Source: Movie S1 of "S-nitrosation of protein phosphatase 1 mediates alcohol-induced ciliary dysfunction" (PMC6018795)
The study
The authors ask how prolonged alcohol exposure affects control of ciliary beat frequency in airway epithelium and what part PP1 plays. They use bovine axonemes, mouse tracheal tissue and cells, and primary human airway epithelial cells grown at air-liquid interface and transduced with lentivirus.

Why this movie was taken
It is part of the basic description of the human cultures made to express tagged PP1. PP1 alpha fused to EGFP (green) is driven by a foxj1 promoter, which is specific to ciliated cells. Green shows where the fusion protein is; there is no other marker. Single panel, 63X. No alcohol or other treatment is mentioned for this movie. The caption does not say whether the PP1 is wild-type or the cysteine 155 to alanine mutant (wild-type is likely). Frame interval, total duration and scale are not given; the file has 18 frames.

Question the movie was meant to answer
Where is the PP1-EGFP signal in these cultures, and do any labelled structures move?

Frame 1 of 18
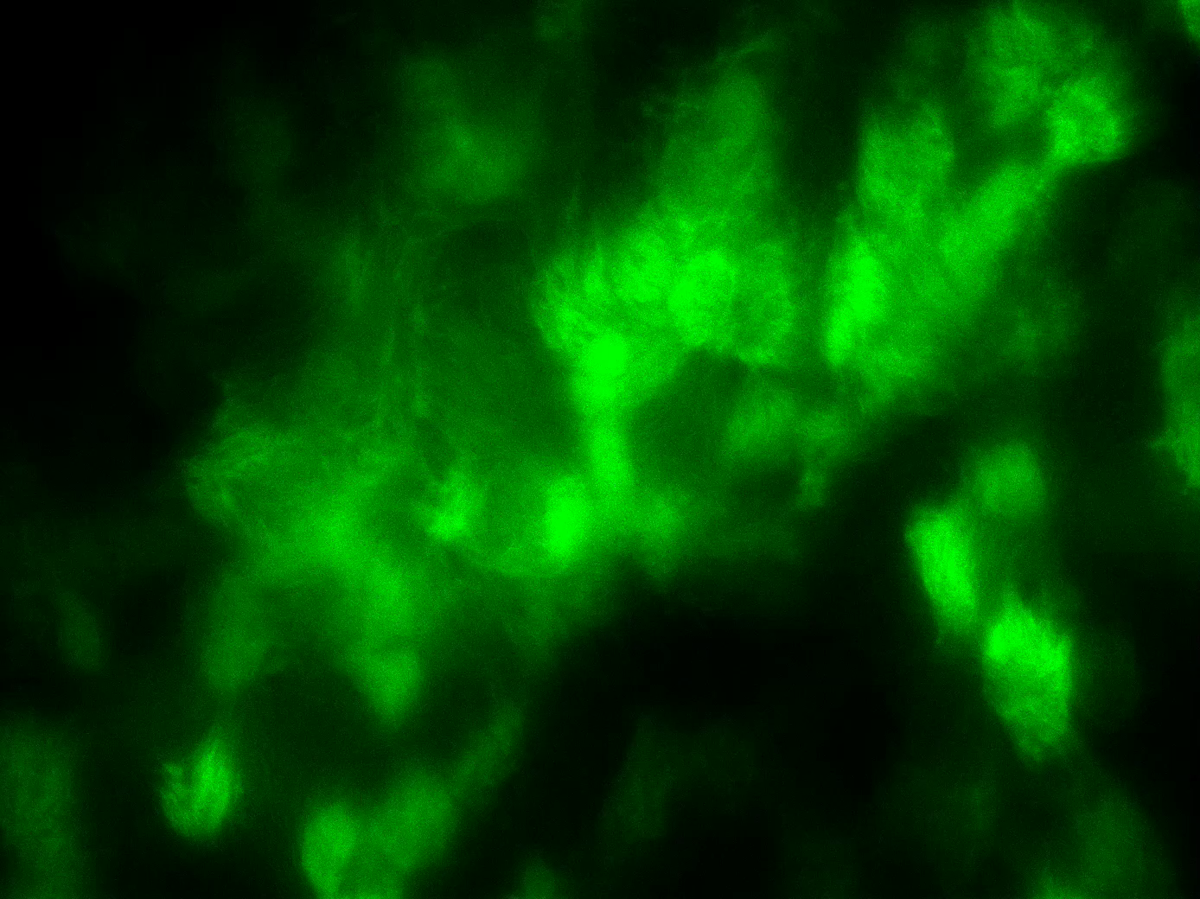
Ciliated cells in this human airway epithelium are making PP1 alpha-EGFP, because the lentiviral transgene runs from the foxj1 promoter, which is active in cells that build motile cilia. Each such cell normally carries a couple of hundred cilia on its apical surface, and dynein motors slide the axonemal microtubules to bend them and move mucus. In other work, kinases such as PKA speed the beat by phosphorylating axonemal proteins, and PP1 can reverse phosphorylation of this kind, so a phosphatase held in the cilium would sit beside its targets. The movie asks whether the fusion protein gets there and whether the structures carrying it move.

At this moment the fusion protein fills many cell-sized patches and also marks fine, hair-like strands that fringe several of them and form brush-like tufts, most likely cilia. The more uniform signal is probably cytoplasmic PP1, though out-of-focus light from stacked cells and cilia blurs that boundary. Expression is uneven: bright cells lie near faint ones and unlabelled areas, as expected if cells took up different amounts of virus and some are non-ciliated. One frame cannot show beating, and without an axonemal marker the ciliary identity rests on shape.

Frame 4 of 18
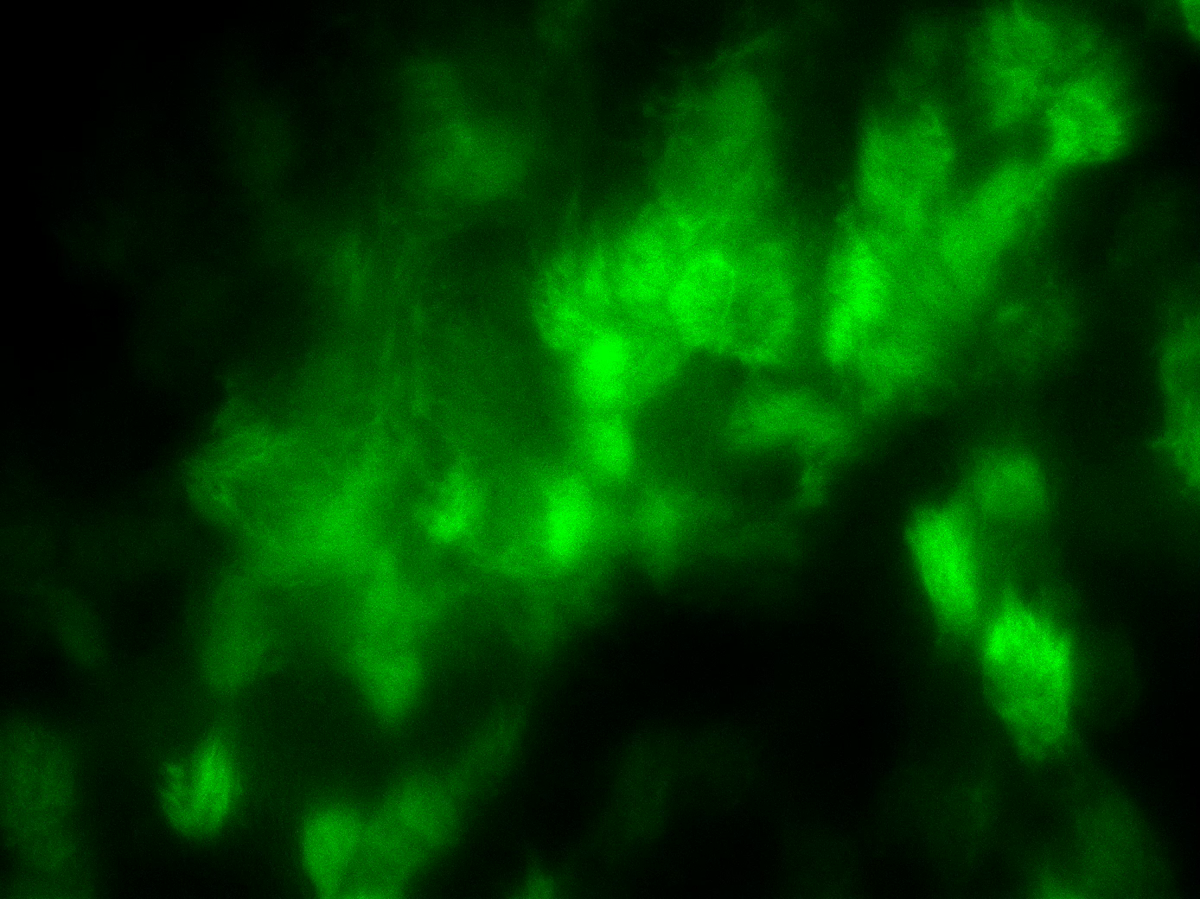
A few of the PP1-EGFP structures are moving back and forth, as expected if dynein-driven bending is swinging cilia that carry the fusion protein. Beside the unlabelled gap in the main cell cluster, a patch that was split in two fuses into one band, splits again, then re-forms the band. The bright strip across the gap lengthens and shortens in step, while neighbouring cells stay put, so this is not stage drift. A return every second frame fits a repeating stroke, but with unknown frame spacing it gives no beat frequency: several beats could pass between frames. Labelled tufts or debris rocked passively by neighbouring cilia could look similar.

Most brush-like tufts, including the bright pair apart from the cluster, barely change. Their cilia may be still, or sampled at a similar phase or blurred by the exposure. The slight dimming across the field is probably EGFP bleaching rather than loss of PP1.

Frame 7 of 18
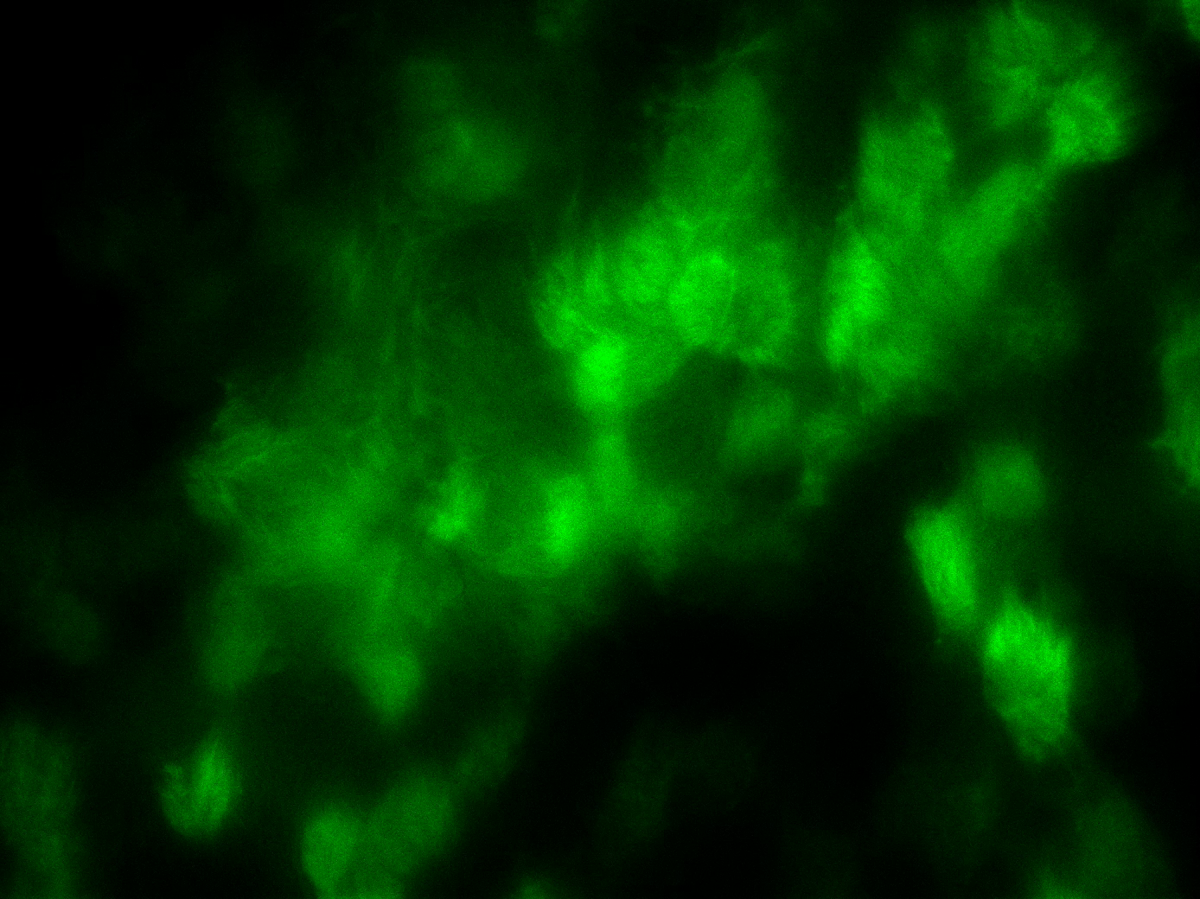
The same PP1-EGFP structures keep switching between two positions, so this is a sustained rhythm, as expected of cilia bent repeatedly by dynein. Beside the unlabelled gap, the labelled band splits, re-forms and splits again, each time in nearly the same shape. The strip across the gap lengthens whenever the band splits. In a faint tuft at the cluster's far edge, toward the isolated pair, a small bright spot fades in those same frames.

Such regular returns argue against loose debris drifting by, though something tethered could still be rocked by neighbouring cilia. The shared timing could mean these structures are mechanically coupled or beat at similar rates, but sampling close to a multiple of half the beat period would also freeze the stroke into two poses. Blurred patches in the half of the cluster beyond the strip move too, on a different rhythm: one stays dim for two frames and then brightens. That makes a single push on the whole cluster unlikely. A focus shift between alternate frames is also less likely, because the neighbouring tufts stay equally sharp.

The crisp tufts still show no clear stroke. The field dims a little further while the label's distribution holds, which again fits bleaching.

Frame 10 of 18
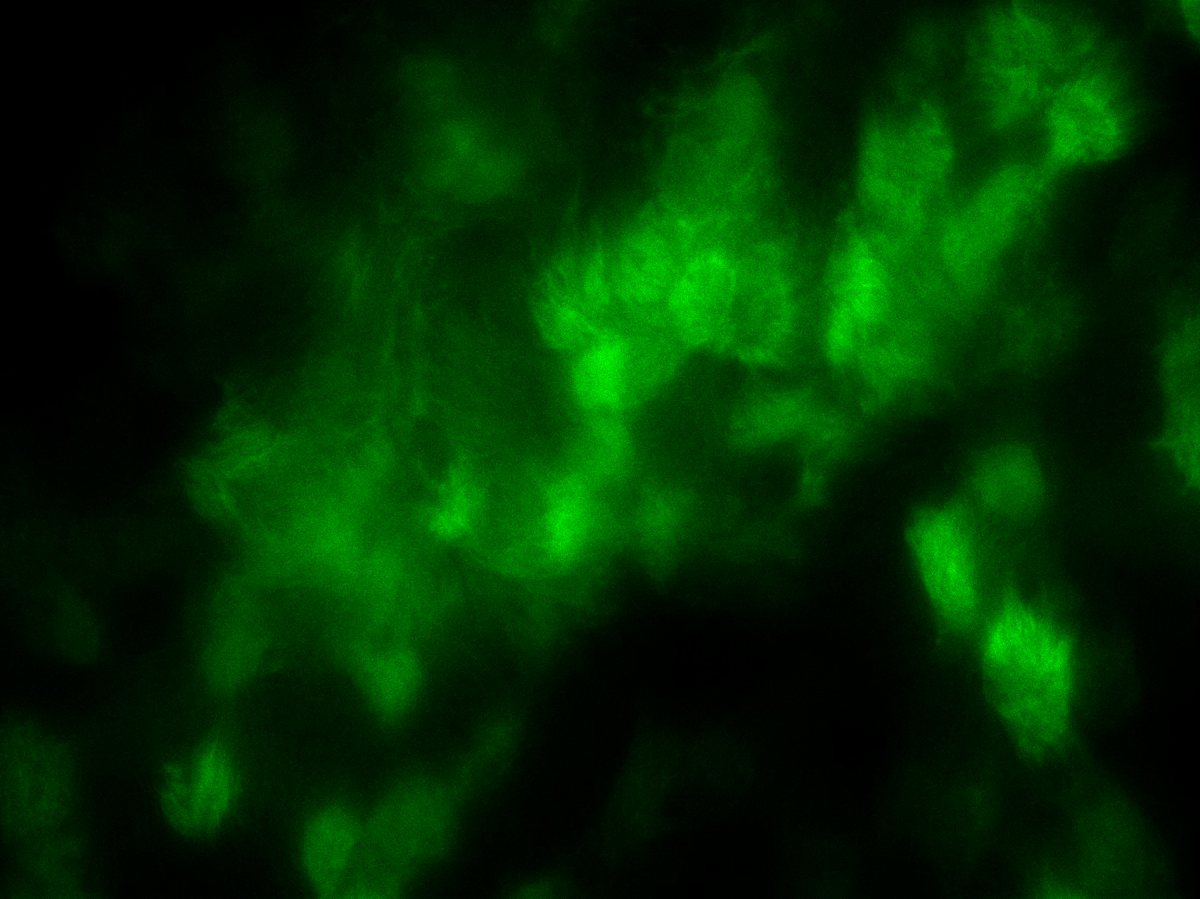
The band and strip keep their two-frame rhythm, so whatever bends them is still cycling steadily, as active dynein in beating cilia would. Next to the unlabelled gap, the PP1-EGFP band forms, splits and forms again. The faint tuft at the cluster's far edge is falling out of step. Its bright spot, which used to shine when the band was formed, is weak the first time the band forms and missing the second. The tuft therefore probably beats at a slightly different rate, which weakens the idea that all these structures are mechanically coupled.

The strip over the gap again shortens when the band forms, but its latest short pose is more slanted and less pinched off from the bright body above than the one two frames earlier. The repeat is close but not exact, perhaps because this beat is also starting to slip against the camera timing.

In the half of the cluster beyond the strip, the blurred patch that dimmed for two frames earlier does so again, a slower apparent rhythm of about four frames.

Seeing distinct poses suggests the exposure does not average over a whole stroke. Tufts whose strands stay crisp are therefore probably not sweeping widely, unless they too are caught at one phase. Why they would be still is unclear; the tagged PP1 cannot be blamed, since moving structures carry it too.

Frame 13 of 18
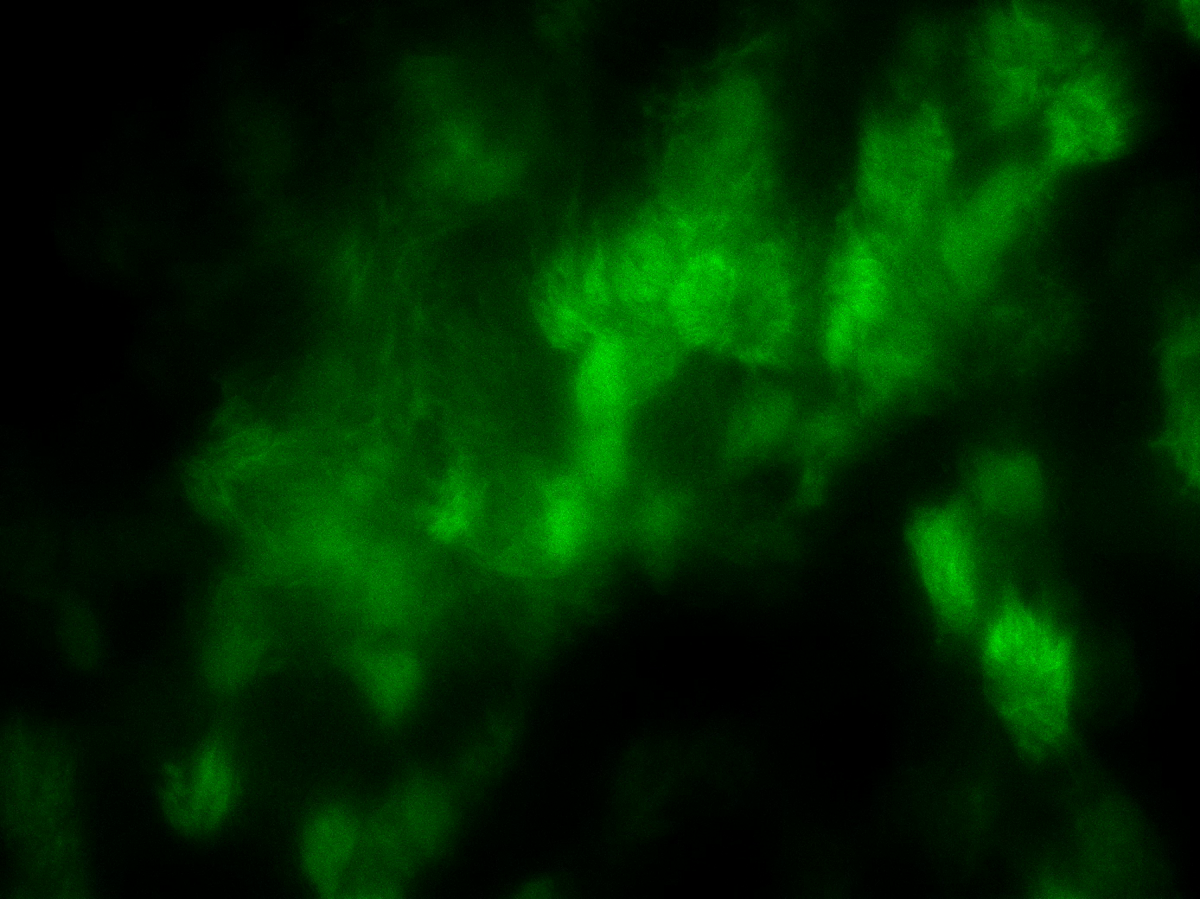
A second structure now leaves the shared rhythm, which strengthens the view that separate groups of cilia beat at slightly different rates. The PP1-EGFP band beside the unlabelled gap still splits, re-forms and splits again on its two-frame cycle. The strip across the gap reaches down, narrowed near its top, while the band is split. As the band re-forms it pulls back only partly and becomes broad and continuous. When the band splits again the strip fails to lengthen, and stands straighter and still joined to the bright body above.

Meanwhile the faint tuft at the cluster's far edge has fully reversed: its spot now shines when the band is split. Two structures slipping at different times argue strongly against one mechanical link, or stage or focus movement, driving them all. Small frequency differences between dynein-driven beats would make each group drift against the frame timing while the band stays nearly locked. In another multiciliated epithelium, the zebrafish nose, beat frequency varies from place to place and cilia synchronise only locally (PMC9940908). An irregular stroke, or passive pushing by hidden neighbours, remains possible.

The crisp tufts, including the isolated pair, hold their shape.

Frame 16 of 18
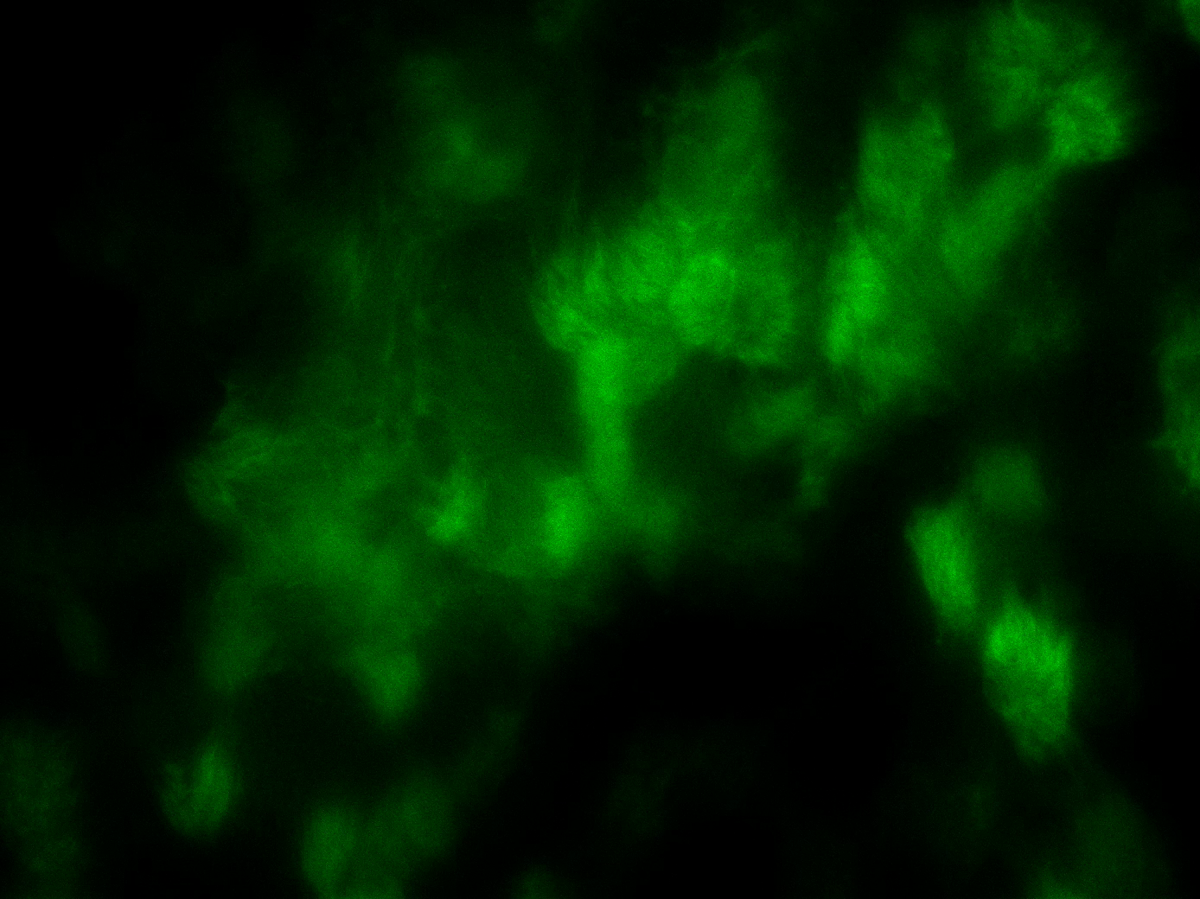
The separate groups of cilia keep beating, and the strip's timing has now reversed, which supports independently timed dynein-driven strokes over a single shared push. Beside the unlabelled gap, the PP1-EGFP band forms, splits and forms again, still on its two-frame cycle. The strip across the gap is broad and fairly long at first, pulls back to a blunt end while the band is split, and then reaches down as a narrower, tapered strip while the band is formed. Early in the movie the strip was long when the band was split, so their relationship has reversed, as it did earlier for the faint tuft at the cluster's far edge.

The swing is again about as large as early in the movie, so the strip did not simply weaken; its small movement a few frames ago is what a beat passing through the halfway phase would show. A small frequency difference between ciliated cells would do this, though a variable stroke or passive rocking could too. The unknown frame interval still prevents a beat frequency.

The isolated pair and other crisp tufts keep their shape. Motion is not confined to the band and strip, however: blurred patches in the far half of the cluster still change on rhythms of their own, so several labelled groups are active.

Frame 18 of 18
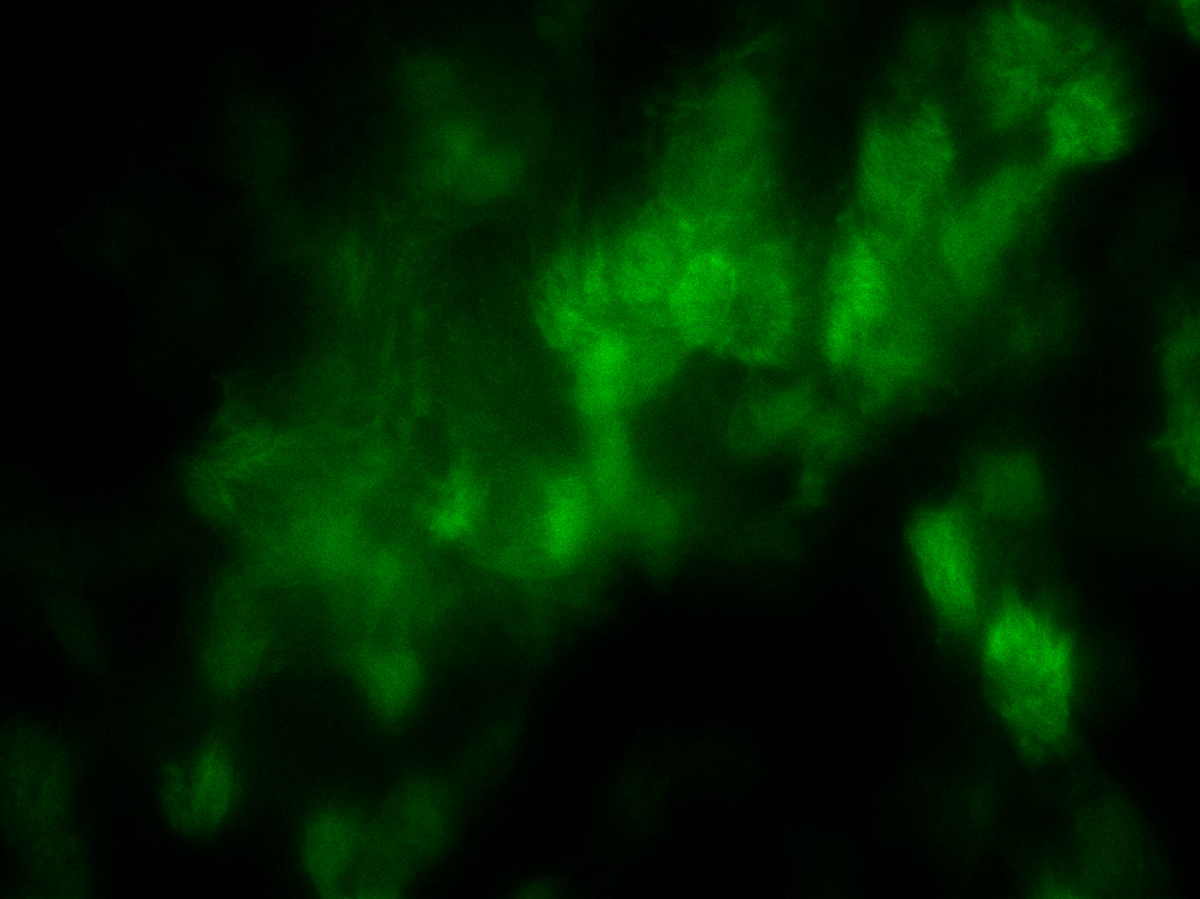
The beating structures complete one more cycle, so the motor activity inferred earlier lasts to the end of the movie. Beside the unlabelled gap, the PP1-EGFP band splits and re-forms. The strip across the gap shortens to a blunt end while the band is split, then reaches down again as the band re-forms, keeping the reversed relationship. Its long pose now has a dimmer waist below the bright upper part, while its lower end keeps its brightness. That closely resembles the waisted long pose of the early frames, only now it comes when the band is formed. A stroke that returns to its old poses half a cycle late fits slipping phase better than an irregular stroke.

Overall, PP1-EGFP occupies cell bodies and cilia-like tufts. The band, the strip, the far-edge tuft and several blurred patches move, on more than one rhythm, while the crisp tufts do not. The fusion protein therefore probably enters cilia that can still beat. Without an EGFP-only comparison or axonemal marker, this movie cannot tell axonemal binding from simple diffusion into the cilium.

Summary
These human airway ciliated cells make PP1 alpha-EGFP from the foxj1 promoter. The fusion protein fills cell-sized patches and marks hair-like strands, probably cilia, from frame 1 onward. Motile cilia bend when dynein slides axonemal microtubules, and in other work kinases and phosphatases tune that beat.

Several labelled structures in the main cluster move rhythmically from the first frames to frame 18. Beside the unlabelled gap, a band is split in odd frames and formed in even ones throughout. The strip across the gap first keeps time with it, long when the band is split (frame 7) and short when it is formed (frame 10). It loses step at about frame 13 and by frames 16 and 18 is long while the band is formed. A faint tuft at the cluster's far edge makes the same reversal earlier, at about frame 8. Blurred patches in the other half of the cluster follow apparent rhythms of about two and a half and four frames. Independently beating cilia would explain this best. The crisp tufts, including the isolated pair, hold their shape. The displayed signal falls by about half without redistributing, probably through bleaching. Elapsed time is unknown, so only frame numbers can be given.

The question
The movie answers it partly. PP1-EGFP lies in cell bodies and in brush-like, cilia-shaped tufts throughout; frame 1 shows this best, because the label is brightest. Some labelled structures do move: frames 7 and 10 show the band and strip in opposite poses, and frames 17 and 18 show them again with their timing reversed. Repeated returns while neighbouring tufts stay put argue against drift. Ciliary identity rests on shape alone, and passive rocking is not excluded. The clearest movers are broad patches, whereas the crisp, hair-like tufts barely move. The movie cannot give a beat frequency or distinguish axonemal binding from free protein inside cilia. The paper's companion movie of membrane-stripped axonemes, described as viewed at 488 nm, bears on binding but shows no EGFP-free control.

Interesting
First, the moving groups do not share one rhythm: the strip and far-edge tuft slip against the band at different times, and other patches have slower apparent cycles. Cells may beat at different rates with only local coordination, as in the zebrafish nose (PMC9940908). I am confident of the slip, moderately sure of its cause; the apparent cycles are not true beat periods, because sampling may alias them. High-speed imaging at a known frame rate would separate distinct frequencies from irregular strokes.

Second, crisp tufts stay still while labelled neighbours move. Brightness in the isolated pair varies by about 1% around its steady decline, against roughly 15% in the band and strip. They could be immotile, immature or damaged cilia; being caught at one phase in every frame is less likely, since the beating groups differ in rhythm. I am confident they look still, but not why. Fast transmitted-light imaging of the same cells, compared with untransduced and EGFP-only cells, would test this and any effect of the fusion protein.

Third, the isolated pair keeps nearly 60% of its displayed signal to frame 18, more than faint cells do, but similarly bright cells in the main cluster keep about as much. The difference follows brightness, so background or display scaling explains it better than separate PP1 pools, and very few pixels are saturated even in frame 1. Background-corrected bleaching curves and FRAP within cilia, against EGFP alone, would be needed to reveal a bound pool.

